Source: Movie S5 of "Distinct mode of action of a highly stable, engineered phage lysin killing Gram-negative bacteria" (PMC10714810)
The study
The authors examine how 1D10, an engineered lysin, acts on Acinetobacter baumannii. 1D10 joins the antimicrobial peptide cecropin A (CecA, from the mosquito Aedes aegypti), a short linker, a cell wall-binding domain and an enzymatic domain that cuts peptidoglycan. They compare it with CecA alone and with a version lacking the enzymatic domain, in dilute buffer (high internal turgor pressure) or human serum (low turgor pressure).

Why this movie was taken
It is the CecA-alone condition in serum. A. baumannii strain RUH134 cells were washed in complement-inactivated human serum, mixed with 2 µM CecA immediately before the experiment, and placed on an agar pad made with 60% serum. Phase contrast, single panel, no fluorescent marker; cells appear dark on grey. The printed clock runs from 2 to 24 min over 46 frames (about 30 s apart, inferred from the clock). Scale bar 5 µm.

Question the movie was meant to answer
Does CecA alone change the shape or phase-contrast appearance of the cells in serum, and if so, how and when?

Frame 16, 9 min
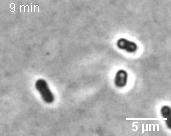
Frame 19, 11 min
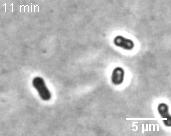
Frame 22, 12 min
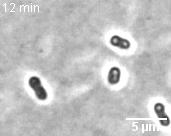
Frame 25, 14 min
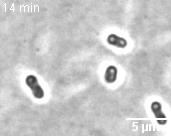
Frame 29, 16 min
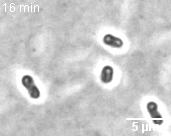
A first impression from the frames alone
A grey low-density zone opens at the division site and outlasts the pale-centre cycle. Seen: the waist lightens from about 12 min and forms a grey band by about 16 min. It then widens into the second half while both ends stay dense, and by 24 min the outline there is nearly straight-sided. It grows while the pale centres fade, so it is a separate process. Inference: cytoplasm retracts from the septum, leaving dilute periplasm under a lifted outer membrane. Gap growth in normal late division is an alternative, but would not readily fill the outline.

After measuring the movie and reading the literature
Grey mid-cell zone in one treated dividing cell
In one of two fully visible pinched bacteria treated with cecropin A in serum, the middle stays grey and the grey zone lengthens to about one micrometre while both ends turn dark again; a third, partly hidden cell looks similar, and what the grey zone contains is untested.

The claim that survives is small. In 1 of 2 fully visible pinched cells, a grey midcell zone outlasts the pale-centre phase; a third cell, half hidden, looks similar; 0 of 5 other movies repeat it. Nothing here tests what the zone contains.

Counter-evidence first. The top cell is also pinched, loses its pinch more completely, and never forms a grey zone: its waist stays the darker part. In the long pair the zone is distinct only from about 19-20 min, not 12-16 min, and does not brighten after frame 25; the ends darken around it. The straight outline is not a gradual result. The waist narrows to 6 px, then measures 8.5 px one frame later, and ends at the same waist-to-lobe ratio as in frame 1. Contrast falls from 0.24 to 0.18 at that step, so a thin neck made part of the earlier paleness.

What remains is nevertheless real signal. The waist of the long pair stays near half background while its lobes fall from about 0.5 to 0.31, against a scatter of 0.009, and raw grey levels agree. Its half-contrast length grows from about 0.5 to 1.2 um, chiefly into the second lobe. The last two frames, with a wide waist again, still show the zone. The sudden refilling is confined to this cell, so refocusing is unlikely. The edge cell changes in the same direction where visible, but the scale bar hides half of it.

In the other movies, 1D10 in serum leaves only a polar grey patch, and CecA-linker1-CBD in serum shows a septal gap present from the first frame. The dilute-buffer movies show no new lasting zone. The single untreated serum control cell shown divides with a sharp dark notch, which argues against normal division, though it ends at 17 min.

The cause is inference. Uneven density inside a permeabilised cell is somewhat likelier than cytoplasm withdrawing under a lifted outer membrane; a thin or tilted neck is a serious rival. Unmarked phase contrast cannot separate them.

The paper reports general phase-contrast change, 'starting at the septum'; Fig 2D shows the other pinched cell type and stops at 17 min. The nearest opened paper shows a displaced outer membrane and coagulated cytoplasm in A. baumannii under another cecropin. Septal preference is known for LL-37 and cited for CecA. Only the live timing and midcell position, in one clear cell, are left as new.

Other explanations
(1) The reader's version: cytoplasm withdraws from the septum under a lifted outer membrane (about 20%). For: sited at a constriction, fairly sharp edge with the second lobe, lengthens to 1.2 um, flank refills within one interval. Against: 1 of 2 pinched cells only, outline no wider than at the start, narrowing before the jump, and grey level cannot separate periplasm from dilute cytoplasm. Needs compartment markers; not run.
(2) Thin or tilted neck (about 25%; it surely adds to f36-44). For: waist narrows to 6 px, halo intrudes, contrast falls when it refills. Against: at f45-46 the waist is 8.25-8.5 px wide and still 0.18 paler than the lobes. Tilt cannot be tested without a focal series.
(3) Normal late division (<3%): the one untreated serum cell shown divides with a sharp dark notch and no grey zone to 17 min, but that control is a still series that ends before the zone is distinct here; the pair does not lengthen (27-28 px).
(4) Focus, brightness or codec artefact alone (<5%): neighbours behave differently in the same frames.

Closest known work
Nearest: PMC4032720 (opened): housefly cecropin on A. baumannii, TEM after 60 min; outer membrane 'distended and displaced' from the plasma membrane, coagulated cytoplasm, efflux. Same organism and peptide family. Left as new: only the live time course and midcell position, in 1 clear cell, in serum.
PMC10714810 (opened): same movie; general phase change and septal onset reported, late grey midcell zone not.
PMC5509375 (opened): LL-37 on E. coli; septal band of peptide, septating cells permeabilised earlier, cells shrink. Same septal preference; no lasting pale septal gap in the passages read.
PMC6338858 (opened): LL-37 shrinkage and cytoplasm rigidification in E. coli; no grey zone in the passages read.
PMC4570785 (search abstract only): defensin causes severe non-lytic plasmolysis in E. coli. The source's ref. 14 on CecA single cells was not found and not read, so it could already contain this.

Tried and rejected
Display drift: rejected by raw grey levels. Refocus at f44-45: unlikely, neighbours and background do not change. General rule for pinched cells: rejected by the top cell. Repeat in 1D10 serum (S4): midcell pale streak fades to 0.01 by f66, only a small polar grey patch remains (0.18). Repeat in CecA-linker1-CBD serum (S7): septal gap already 0.40 at f1, 0.49 at the end, so not newly formed. Dilute buffer: S3 pair B waist stays at 0.03-0.16, pair A has a gap from the start (0.28); S6 waists stay at or below the mean of their lobes; S1 viewed only. A check stopped with an error on the last S6 cell and produced no images; its areas for the S7 pair and S6 c2 are segmentation failures and unused. Not run: compartment markers, focal series, further CecA-serum cells (none available), Movie S2 (opening limit).

